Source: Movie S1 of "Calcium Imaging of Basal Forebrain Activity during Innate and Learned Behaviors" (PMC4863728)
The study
The authors image calcium in cholinergic, GABAergic and glutamatergic neurons of the mouse basal forebrain, through an implanted microendoscope lens, during spontaneous behavior in the home cage or a head-fixed sound discrimination task.

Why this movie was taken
It is an example of the home-cage recordings. In a ChAT-Cre mouse, a virus makes cholinergic neurons express the calcium sensor GCaMP6f (brighter when calcium rises). A miniature fluorescence microscope is fixed to the head. Left: webcam view of the freely moving mouse, with a printed clock and a word below naming the behavior (scored by hand; the study's categories are eating, grooming, moving, running and sitting). Right: synchronized calcium image in grayscale, with a red circle marking the analyzed region of interest. Bottom right: its ΔF/F trace in red; the white vertical line is presumably the current time. Imaging was at 20 frames per second; the clock suggests separate excerpts of a longer session, but this is not stated. Scale bars 50 µm and 5% ΔF/F.

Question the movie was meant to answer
Does the calcium signal of a cholinergic basal forebrain neuron change with what the mouse is doing, and if so, how?

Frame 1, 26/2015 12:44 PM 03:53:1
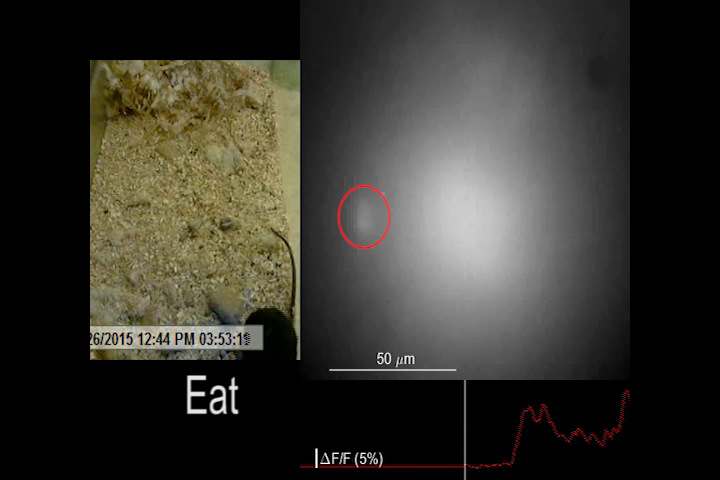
Cholinergic neurons of the basal forebrain send long, branching axons to the cortex, where acetylcholine shifts circuits toward an alert, responsive state. Other studies find these neurons more active during arousal and movement, and also around reward and punishment. When such a neuron spikes, calcium enters through voltage-gated channels, binds GCaMP6f and brightens it, so ΔF/F reports recent firing smoothed over a few hundred milliseconds, without counting spikes. The experiment asks whether one neuron's calcium follows what a freely moving mouse chooses to do.

At this moment the mouse is scored as eating. Its dark hindquarters and tail lie in the near corner of the cage, with the head and any food out of view, so the label rests on the authors' scoring. The circled cell, presumably a soma, is faint and sits near its baseline, where the trace meets the time line. The neuron is therefore in a low-calcium state, probably firing little, though low calcium does not prove silence. The perfectly flat line before this point is likely padding, so it says nothing about earlier activity. The broad central glow is mostly out-of-focus fluorescence and uneven illumination, which can dilute the cell's signal. The trace ahead climbs by roughly 15–20%, so the behavior accompanying that rise is the test.

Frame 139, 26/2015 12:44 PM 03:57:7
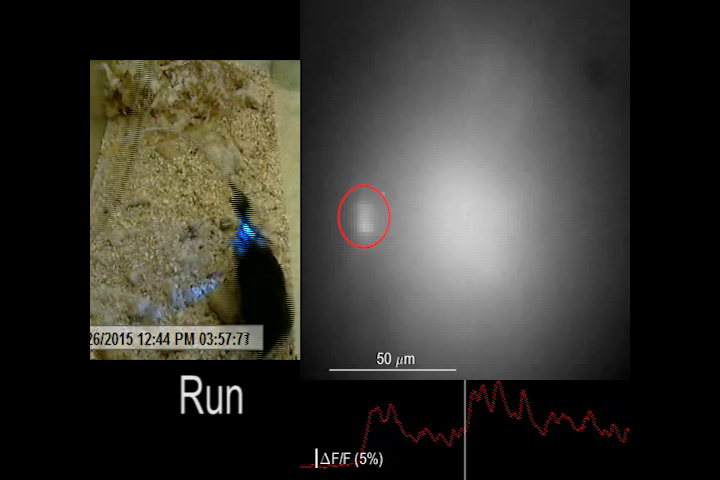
The cholinergic neuron becomes active as the mouse breaks off eating and turns to leave. From about clock 03:54.55, just after the switch in scoring from Eat to Run, its ΔF/F climbs from baseline to about 15% in roughly half a second, and the circled cell brightens. A rise this steep suggests a burst of spikes opening calcium channels, and a second peak 0.4 s later prolongs it.

The hindquarters are still in the corner as calcium rises, but the head is already stirring: light leaking from the microscope spreads at the same moment. The head comes fully round only from about 03:55.9, and the body then extends along the wall. Calcium has meanwhile fallen to about 6–7%, still above its eating level, and is now starting a second climb as the mouse runs. The neuron therefore does not simply track running speed; arousal, turning or the decision to move could contribute to the first burst.

The cell stays in place, so sideways brain motion is a less likely cause. The surrounding glow brightens at the same time, though far less than the soma. Out-of-focus neighbors may be joining in, or a small focus or light change may add to the signal.

One transition cannot separate starting to run from ceasing to eat.

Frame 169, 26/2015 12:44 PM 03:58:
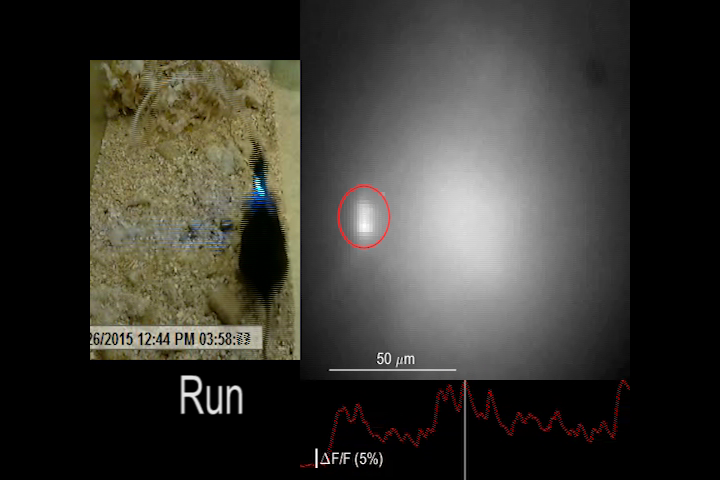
The cholinergic neuron fires a second, stronger bout while the mouse runs in stops and starts rather than steadily. From about 9% ΔF/F, calcium jumps to roughly 20% within about 0.3 s as the animal stretches forward along the wall. It stays high while the body nearly halts and the head shifts sideways, from about 58.04 to 58.44. GCaMP6f's slow decay could hold some of that signal up, but a fresh small peak near 58.24 suggests the cell was still spiking without forward progress.

Calcium then dips to about 15% and climbs to about 22%, the highest level so far, as the mouse moves off again. This rise overlaps the renewed advance, so the frames do not show which leads. Calcium here probably reflects an alert, exploratory state plus bursts near movement onsets, rather than speed alone. The soma brightens and dims in place, which argues against sideways brain motion, though a small focus shift remains possible.

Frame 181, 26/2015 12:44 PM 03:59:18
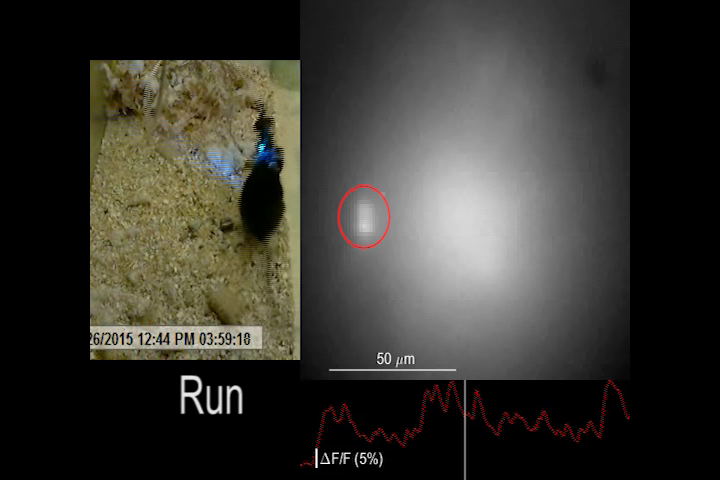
The cholinergic neuron lets its calcium fall while the mouse is still running, which separates the signal further from locomotion itself. Over roughly 0.4 s, ΔF/F drops from its peak near 22% to about 13%, and the circled soma dims in place. Meanwhile the head and hindquarters keep advancing along the wall toward the nesting material, with perhaps some slowing at the end.

The neuron has probably ended or thinned its burst, so pumps and exchangers now remove calcium faster than new spikes bring it in. A fall this quick is compatible with GCaMP6f's decay after a burst, but the indicator's lag means firing may have dropped before the trace did. Calcium remains well above its eating level, so some spiking probably continues. This supports the earlier idea of bursts near movement onset on top of a raised active state, though the approach to the nest or a shift in attention could also contribute.

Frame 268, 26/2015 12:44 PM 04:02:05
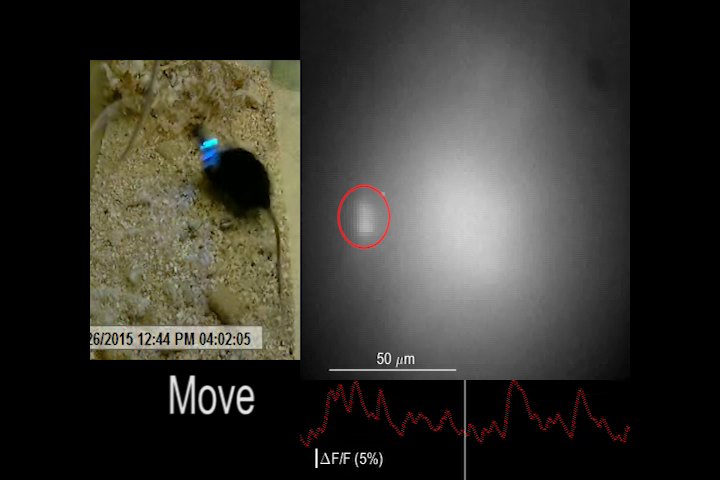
The cholinergic neuron fires one more burst as the run gives way to slower movement, then settles into a weaker active state. ΔF/F rebounds to about 19–20% near 03:59.55, around the scoring change from Run to Move, so the preceding fall was a pause rather than the end of the bout. Calcium then drops to about 8% by 04:00.2 as the hindquarters stay almost in place and the head shifts near the nest.

From there it fluctuates between about 8 and 15%, still above the eating level, which suggests sparse spiking. The mouse bends away from the wall near 04:01.5 and calcium reaches about 14–15%, but a similar bump near 04:00.5 came with little body displacement. Turning alone is therefore unlikely to explain the large bursts. Lower calcium with reduced locomotion fits a graded link to vigor or arousal, though the burst at the slowdown shows it is loose; sniffing or attention to the nest could also contribute.

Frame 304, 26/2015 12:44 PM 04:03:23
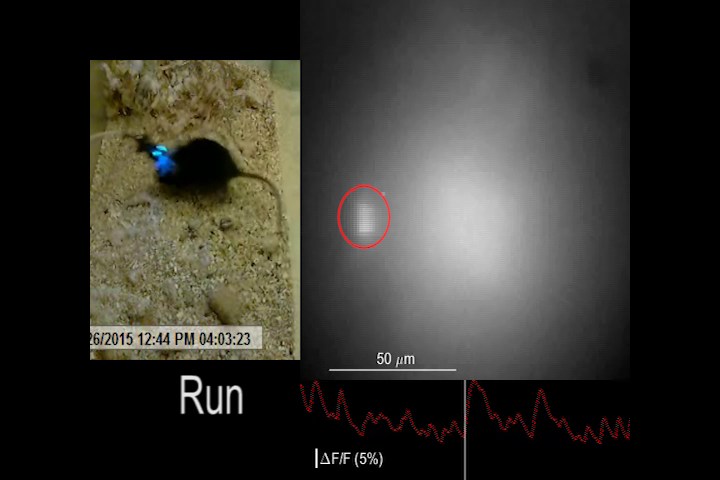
The cholinergic neuron stays in its weaker active state while the mouse scans, and starts a new burst only once the animal sets off again. From 04:02.05 to 04:02.83 the hindquarters hardly leave the wall while the head swings away from the nest and back. ΔF/F only flickers between about 7 and 11%, so the cell is probably spiking sparsely. Head movement alone therefore does not drive large bursts here, and the modest signal also argues against head motion creating them as an artifact.

By about 04:02.98 the scoring has changed to Run, with one of these small flickers just past its crest. By 04:03.23 the body has left the wall and is crossing beside the nest. The trace is only now beginning to climb steeply, from about 8%, and the soma is slightly brighter. Measured calcium thus follows the first displacement this time, unlike the first burst in the corner. GCaMP6f's delay could hide firing that began with the run, but this order weakens the idea that bursts always precede movement.

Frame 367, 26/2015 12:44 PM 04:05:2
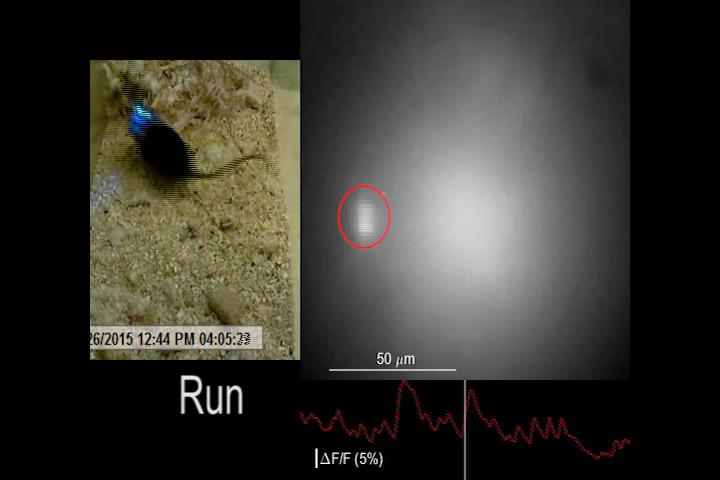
The cholinergic neuron fires a strong burst around the short run, quiets as the mouse settles to groom, and begins a new burst as it runs again. ΔF/F climbs to about 22% within about 0.3 s, peaking near 04:03.5, as scoring switches from Run to Groom, and the soma brightens in place. The mouse then stays hunched with its hindquarters nearly still; its paws are hidden, so grooming rests on the scoring.

Calcium falls to about 10% by 04:04.4. The high signal early in grooming is therefore probably left over from the run-onset burst, decaying as calcium is cleared, and grooming itself seems to bring only sparse spiking. A small rebound to about 13% follows as the head lifts toward the nest near 04:04.9.

Scoring is Run from about 04:04.8, yet calcium sinks back to about 8% by 04:05.2. It climbs steeply only as the body stretches forward. A steep rise has now coincided with or followed the body's displacement at two run onsets, which strengthens a link to launching locomotion, though indicator delay and rising arousal remain possible explanations.

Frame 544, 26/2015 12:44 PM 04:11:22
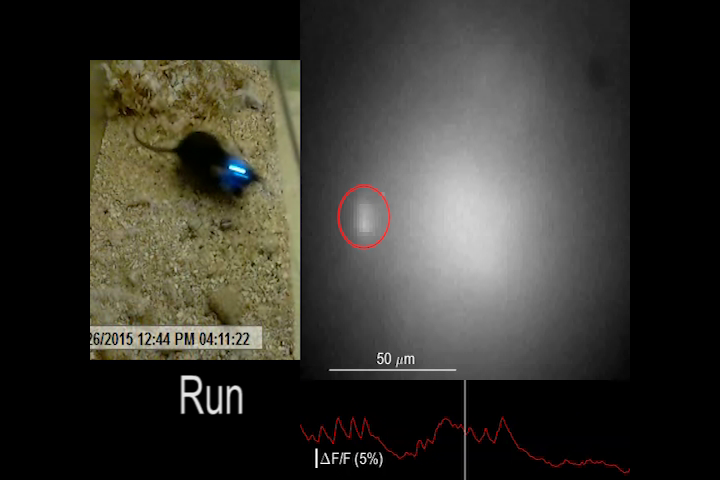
The cholinergic neuron completes its run-onset burst, then drops almost to its eating level while the mouse is still scored as running, so the Run label alone does not set its activity. ΔF/F peaks near 19–20% around 04:05.55 as the animal reaches the nest, and falls to about 7% by 04:06.8 as it investigates there with its hindquarters nearly in place. Small peaks roughly 0.4 s apart, reaching about 12%, suggest brief spike clusters, though rhythmic head motion could contribute.

Calcium then sinks to about 2% near 04:09.3 while the mouse turns away from the nest, and the soma dims in place. Firing has probably almost paused, so turning vigorously is not enough to drive it.

Recovery is slower, to about 12–13% over roughly 1.4 s. It begins before the body clearly sets off across the cage, unlike the last two run onsets, so preparation or renewed arousal may contribute.

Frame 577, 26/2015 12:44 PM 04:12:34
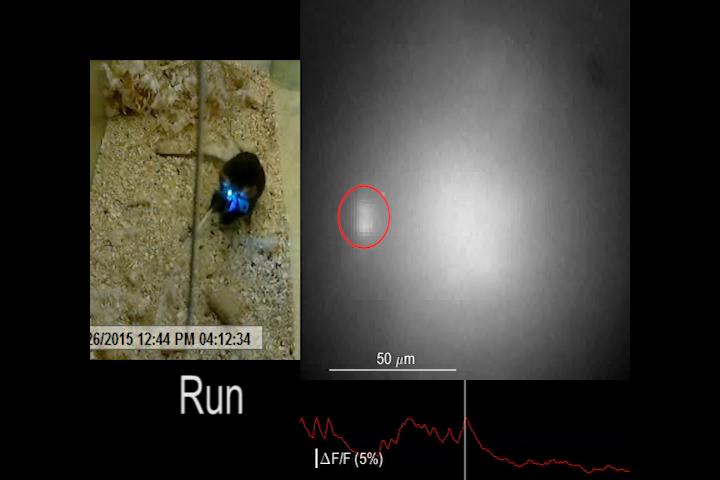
The cholinergic neuron shows another brief rise in calcium while the mouse stands by the wall, so setting off on a run may not be the only thing that can excite it. As the animal finishes its crossing and turns along the wall, ΔF/F declines unevenly from about 9% to 6–7%, with one rebound to about 9% near 04:11.9, probably from thinning spikes. From about 04:11.63 the hindquarters stay almost in place although the scoring remains Run.

The pale strand that swings with the head is the microscope's cable, which hung from the same place as a complete loop when the mouse turned by the nest. Nothing shows the animal handling an object.

Around 04:12.16 the head turns sharply, and within about 0.25 s calcium climbs to roughly 12% as the soma brightens in place. Sniffing or a surge of arousal could drive this burst. The evidence for spiking is weaker than usual, however: the surrounding glow brightens by about 8%, as much as in far larger bursts, so a focus or light change during the turn may account for part of it. Earlier scanning beside the nest brought no comparable rise.

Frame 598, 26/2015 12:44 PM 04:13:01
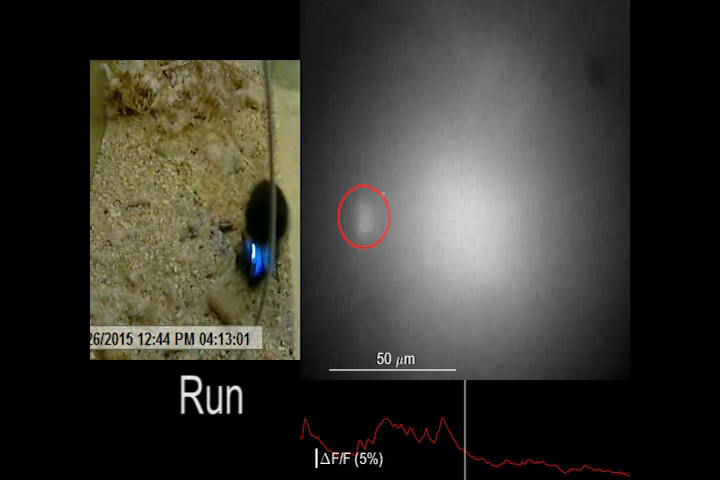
The cholinergic neuron lets its calcium fall away just as the mouse sets off again along the wall, so locomotion here starts on falling calcium. ΔF/F drops smoothly from about 12% to 4% in roughly 0.7 s, and the soma dims in place. The surrounding glow also falls back, mostly within the first 0.5 s, while the soma goes on dimming. With no rebound on the way down, the cell has probably almost stopped spiking, leaving calcium clearance and GCaMP6f's decay to set the pace, although reversal of a focus or light change could have helped the early part.

The head swings toward the wall by 04:12.55, while calcium is already falling. The hindquarters advance clearly only from about 04:12.83. Indicator delay cannot readily explain this order, because the peak came first. The burst may have accompanied preparation to leave, as in the corner, or a moment of alertness, but sustained movement did not maintain it.

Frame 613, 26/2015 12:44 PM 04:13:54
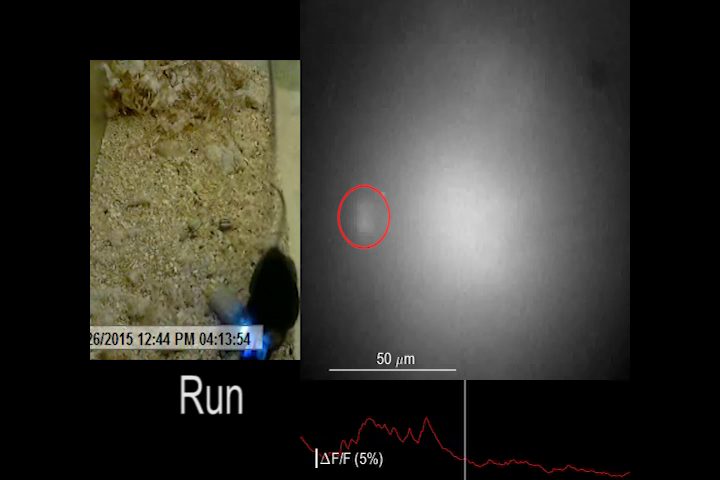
The cholinergic neuron falls nearly silent while the mouse keeps running, so forward locomotion continues here with calcium almost back at its eating level. ΔF/F eases from about 4% to 2% in half a second, a slower fall than before and with no fresh peak, and the soma dims slightly in place. This looks like the tail of the last burst, with calcium being cleared and GCaMP6f recovering while few new spikes arrive.

The mouse advances unevenly: the head and trunk stretch forward along the wall by about 04:13.36, then the hindquarters follow toward the near end of the cage, where it had been eating. An earlier stretch along this wall came with a jump to about 20%, so similar posture and movement can occur with or without a burst. What differs may be internal: leaving food to explore could be more arousing than returning to a familiar place, though that is a guess. A small movement-linked response could be too weak to detect.

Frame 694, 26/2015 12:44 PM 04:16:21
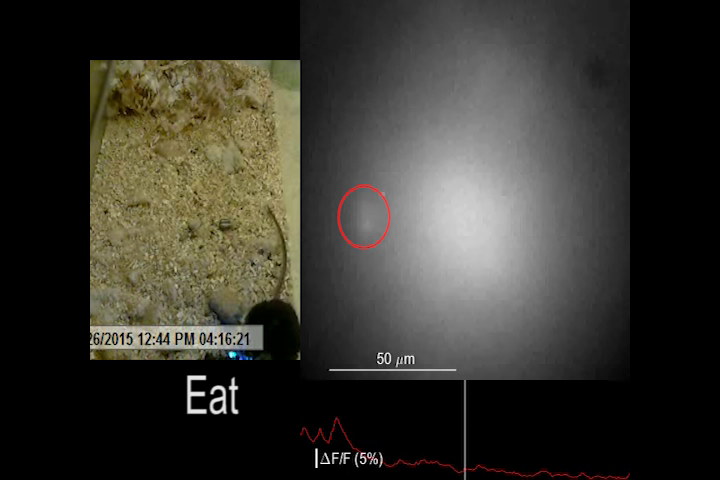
The cholinergic neuron stays in its low-calcium state as the mouse returns to the corner and is scored as eating again, so the pairing of eating with low calcium now appears twice. The fall came first, however: ΔF/F was already near 1% during the last of the run, so eating did not trigger the quieting and may simply fail to rouse the cell.

Scoring changes to Eat by 04:14.01, while the body is still sliding forward; the hindquarters settle only by about 04:14.8. This final advance brings no burst. ΔF/F wavers by a percent or two, too little to identify spikes with confidence, then slips to about −2% near 04:16, slightly below the first eating level. The faint soma stays in place.

Spiking is probably sparse or absent, with a low cholinergic drive suited to a familiar, settled act. Slow baseline drift or bleaching could explain the last small decline. Feeding itself remains hidden.

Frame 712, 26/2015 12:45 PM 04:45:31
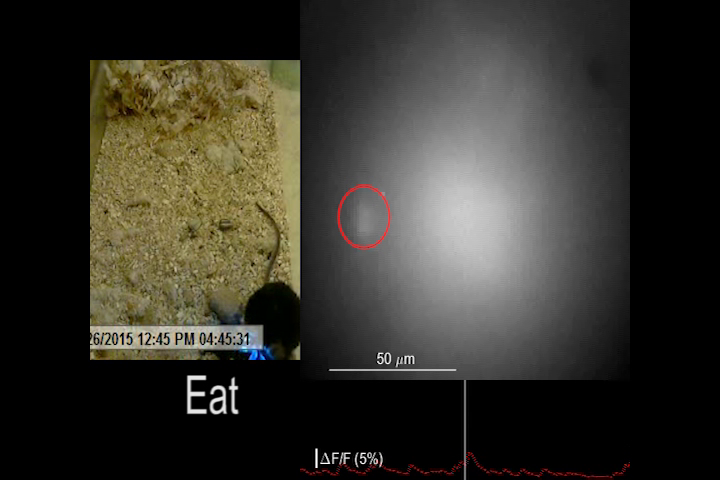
The cholinergic neuron is still in its low-calcium state about half a minute later, again during scored eating, but it now produces small transients rather than an unbroken quiet. Over the roughly five seconds of trace behind the time line, ΔF/F stays near its eating level with bumps of about 2%. It is now climbing toward a peak about 5% above that level, and the soma looks slightly brighter in the same place.

The cell is probably firing occasional spikes or short clusters, letting in far less calcium than the 16–22% bursts around running. The hindquarters remain in the corner but have shifted slightly, and more of the microscope's light is visible. A postural adjustment, handling food or a brief lift in arousal could therefore accompany this event, though small brain motion could contribute.

Eating thus does not abolish activity in this neuron. Whether the mouse stayed in the corner throughout the gap is unknown.

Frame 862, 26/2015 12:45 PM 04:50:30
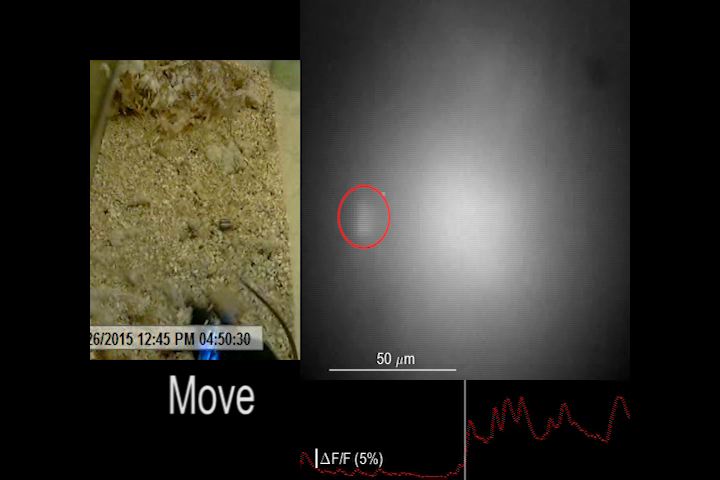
The cholinergic neuron goes from near silence to a steep burst as the mouse stops eating and turns out of the corner, repeating the activation seen when it first left its food. The small transient mostly decays within about half a second, and for roughly four seconds ΔF/F stays near baseline with bumps of only 1–2%, flattening further as the animal sits almost still. Spiking is probably sparse or absent here.

The hindquarters start to leave their place against the wall at about 04:49.7, as scoring changes to Move. Calcium creeps up by only about 1% over the next 0.3 s, then climbs sharply from about 04:50.1, and the soma brightens in place. By 04:50.3 the head has come round, yet the trace is still mid-rise toward about 14% above its resting level. The steep rise thus trails the first displacement by some 0.4 s, probably more than indicator delay alone would explain, whereas at the first departure calcium peaked before the hindquarters left. Here the burst accompanies the turn rather than preparing it.

Because this departure is scored Move rather than Run, running is not required. Arousal at switching behavior is a plausible shared cause, though ending feeding and starting movement remain inseparable.

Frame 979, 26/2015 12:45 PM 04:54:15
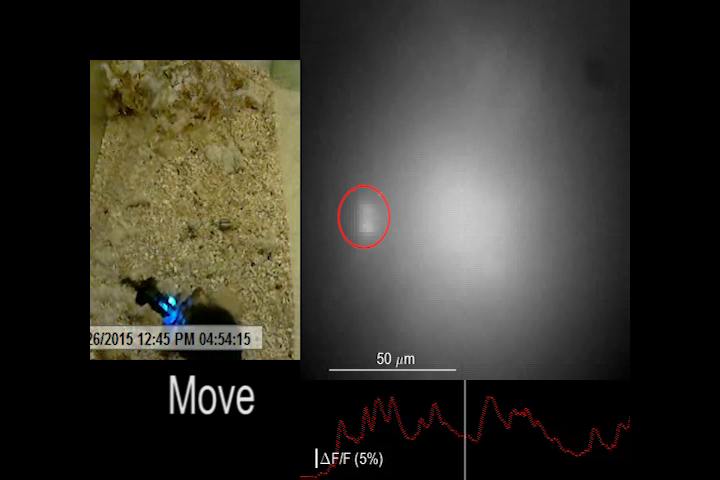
The cholinergic neuron does not stop at the burst of leaving the corner but holds a high active state for nearly four seconds, with little travel by the mouse. Measured from its resting level, ΔF/F dips from a first peak near 14% to about 9%, then climbs again through three peaks about 0.4 s apart to roughly 20% between 04:51.2 and 04:52.0, and the soma brightens in place. These are probably spike clusters whose calcium adds up before it is cleared.

The mouse is swinging its head and trunk from the corner toward the opposite wall at that time. Afterwards the trunk shifts little while the head draws back near 04:52.9. Calcium falls to about 10%, then rebounds to about 19% near 04:53.3, just as the head comes up and reaches out again, and decays while it stays extended. The surrounding glow is near its earlier level at this last peak, so spiking in the cell itself is the likelier source.

Earlier scanning beside the nest, also scored Move, brought only 7–11%, so neither that label nor head movement sets activity. Renewed exploration after eating, with sniffing or heightened arousal, is a plausible cause, though rhythmic head motion may shape some peaks.

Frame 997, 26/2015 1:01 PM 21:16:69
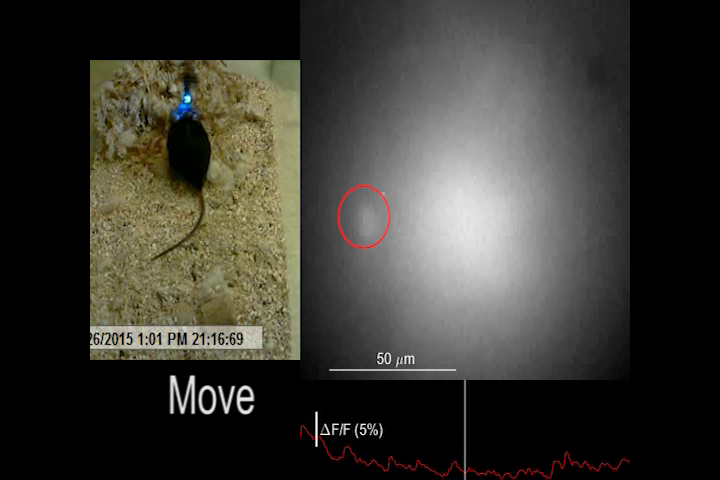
The cholinergic neuron is in a low-calcium state about 16 minutes later, although the mouse is again scored as moving, so this label spans very different activity levels in the same cell. Near the corner it came with 10–20% ΔF/F. Here, over the stretch behind the time line, ΔF/F has declined by about 6–7% and now wavers by about 1%, and the soma is fainter in the same place. The 5% scale bar is almost twice as tall as before, so these wiggles are smaller than they look.

Firing has probably thinned to sparse spikes, with calcium cleared after earlier activity whose behavior we cannot see. The mouse lies stretched out with its head over the nest and its tail trailing; one frame cannot show how fast it is moving. A familiar nest or lower arousal could explain the weak drive, but bleaching or a newly set baseline prevents exact comparison of absolute levels. Only a modest rise of about 3% lies ahead.

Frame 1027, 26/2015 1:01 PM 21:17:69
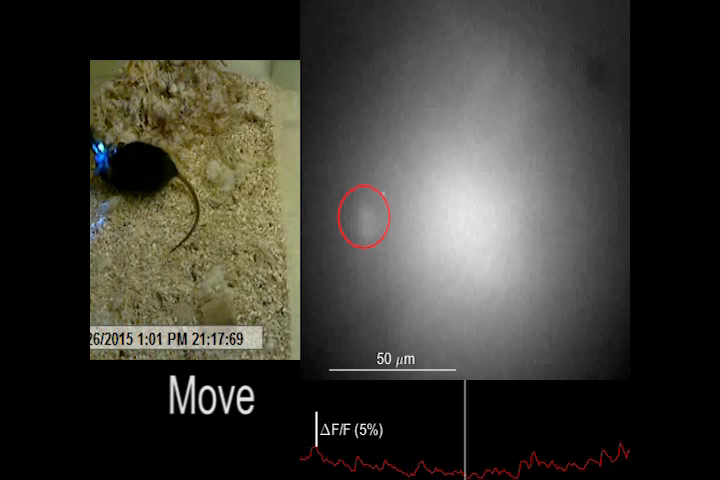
The cholinergic neuron stays in its low-calcium state while the mouse makes a fast, large turn, so reorienting the body is not enough to recruit it. Between about 21:16.9 and 21:17.4 the head swings from the nest toward the side wall through roughly a right angle, and the trunk pivots behind it. ΔF/F only wavers by about 1%, with no transient during the turn or in the few tenths of a second after it, long enough for GCaMP6f to report a sizeable burst. Spiking is probably sparse, though a few spikes could go undetected.

Turning out of the feeding corner, also scored Move, came with about 15–20%, so the difference may lie in arousal or in what the turn leads to. The soma keeps its place and brightness despite the rapid swing, which weakens head motion as the source of the earlier bursts. A rise of about 3% begins only about 1.5 s ahead.

